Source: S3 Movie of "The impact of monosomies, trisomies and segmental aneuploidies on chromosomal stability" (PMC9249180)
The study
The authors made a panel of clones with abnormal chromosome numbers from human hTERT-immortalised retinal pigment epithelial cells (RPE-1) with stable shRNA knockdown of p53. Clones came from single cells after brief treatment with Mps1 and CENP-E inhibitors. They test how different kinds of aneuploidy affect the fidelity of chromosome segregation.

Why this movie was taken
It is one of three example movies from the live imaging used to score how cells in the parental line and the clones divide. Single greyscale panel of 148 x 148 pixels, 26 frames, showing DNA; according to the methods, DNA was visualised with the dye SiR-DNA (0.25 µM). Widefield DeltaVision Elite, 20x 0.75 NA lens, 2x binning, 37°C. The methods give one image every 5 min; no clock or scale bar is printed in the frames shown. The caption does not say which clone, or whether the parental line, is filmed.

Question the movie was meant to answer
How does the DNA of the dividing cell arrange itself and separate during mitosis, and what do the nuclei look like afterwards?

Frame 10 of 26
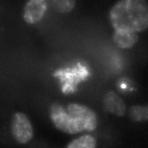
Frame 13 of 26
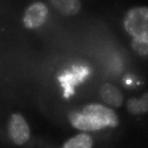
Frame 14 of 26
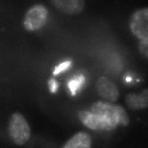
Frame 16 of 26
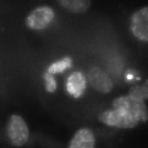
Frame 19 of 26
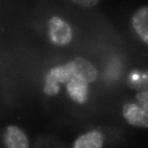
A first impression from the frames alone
Each outer set parts at right angles to its own chevron arm, which points to two anaphase axes instead of one split half-plate. Seen: in frame 13 the chromosomes form a bent two-armed array. One frame later a compact bar lies roughly parallel to the longer arm and a smaller body roughly parallel to the shorter arm. The set on the hollow side still keeps a bent wedge shape, and it collapses into a rounder mass by frame 15. Inference: two plates sharing one pole would give two tilted outer sets and one V-shaped set converging on that pole. A bipolar anaphase that merely broke one half-plate would be expected to give two pieces moving in about the same direction. The notes treat these models as equal on DNA share, but shape and direction of movement can separate them. A strongly bent bipolar plate could still mimic this.

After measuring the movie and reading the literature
Three-way division: two plates probably share one pole
In one cell, two bar-shaped chromosome sets spread apart while a compact third set with about half the DNA stays opposite, as expected if two plates share one of three spindle poles; the poles are not labelled, and the paper already calls this a multipolar spindle.

When a dividing cell has three spindle poles, its chromosomes can line up as two plates that share one pole. The shared pole should then receive half the DNA as one focused set, and each other pole a single bar. The first reader proposed this for the one dividing cell in S3 Movie. I think it is probably right, but not for the reasons given.

First, what failed. The poles are not labelled, so three poles cannot be shown. The outer sets' movements cannot be told apart: they differ by only about 25 degrees, over shifts close to image drift. The fact that each bar stands square to its line to the inner set looked persuasive, but a bent two-pole plate gives the same angles. Arm midlines match the bars only to about 20 degrees, and a short stub makes the array T-like.

What is seen is this. In frame 13 the chromosomes form a bent mass with outer edges near 30-34 and 110 degrees. Five minutes later a large bar lies at 34-35 degrees and a small one at 88-94 degrees; DNA shares are about 36, 15 and 49%, approximate because bright pixels saturate. The inner set is a wedge that rounds by frame 15.

The useful test is how wide each side becomes. The two outer bars together are 1.9-2.5 times as spread as the inner set, against 0.91-1.15 for sister sets in both control movies. Compared with the array in frame 13, the outer bars widen to 1.14-1.26 while the inner set shrinks to 0.50-0.59; in both controls both sets shrink, to 0.65-0.78. Overlap after shifting one side onto the other is 0.24-0.34, against 0.53-0.71 in controls. This favours two poles on one side and one on the other.

The limits are firm: one cell, two anaphase frames, and two controls whose plates are straight. A bent two-pole plate that bunches on its hollow side and splays on the other stays possible, at about 12%. A small third plate is also possible. Cause and number of daughter cells are untested.

The paper had already named the event, 'Example of multipolar spindle', and its error-rate figures pool such cells as 'other'. Sister separation along several axes of a tripolar spindle is already modelled in human embryos, and unequal three-way segregation is documented in human lines. What is left is one measured example.

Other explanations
1. Strongly bent two-pole plate whose outer half broke at the bend, about 12%. For: C is about equal to A+B; motions differ by only about 25 deg; it predicts the same squareness; A and B are rejoined in frame 16. Against: it does not readily explain A+B widening while C shrinks or the spread ratio of 1.9-2.5. The controls have straight plates, so uneven shrinkage of a bent plate (concave side bunching, convex side splaying) is not excluded.
2. Three poles with three plates (closed Y), about 7%. For: left stub and T shape in frames 9-12. Against: A and B are straight bars and C holds about half the DNA, leaving little for an A-B plate.
3. Four poles, or a pole hidden in depth, about 2%. C rounds up as a single mass; one focal plane cannot rule it out.
4. Image artefact, below 1%. Summed signal is kept from frame 13 to 14 and no frames repeat.

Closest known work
Nearest: PMC5575028 (passages read) models tripolar mitosis in human embryos, with chromosomes recruited at random to one of three axes and sisters separating normally on each; genotypes fit each chromosome being present in two of three daughters. Same: sister separation along several axes of one tripolar spindle. Differs: three axes, embryos, genotyping rather than plate shape.
PMC2289843 (passages read): tripolar divisions with tubulin, FISH and H2B-GFP in human lines; unequal DNA shares; 2-1-1 is the commonest disomic pattern. The passages read do not measure plate angles.
PMC2719800 (passages read): most multipolar spindles become bipolar before anaphase; 40-67% of multipolar divisions fail cytokinesis.
PMC6422193 (passages read): RPE-1 with extra centrosomes; over 80% cluster to bipolar by anaphase.
PMC3208627 (passages read): p53 abnormality raises multipolar mitosis in tetraploid cells.
Left as new: only the measured shape of one open, two-plate tripolar anaphase from a DNA dye.

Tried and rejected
Direction of motion, frames 14-15: shifts of 2-4 px are comparable to drift of 1-2 px. Squareness of bars to the line to C: rejected as evidence after the shifted-copy model gave the same angles; I had counted it as support before. Three-segment arm fits: unstable. Lower-arm axis by elbow cut: 65-90 deg in frame 13, 31-90 in frame 12. Neighbour tracks: three of five merged with other objects. DNA content against neighbours: overlap and saturation. Whether A and B share one daughter cell: no membrane label.

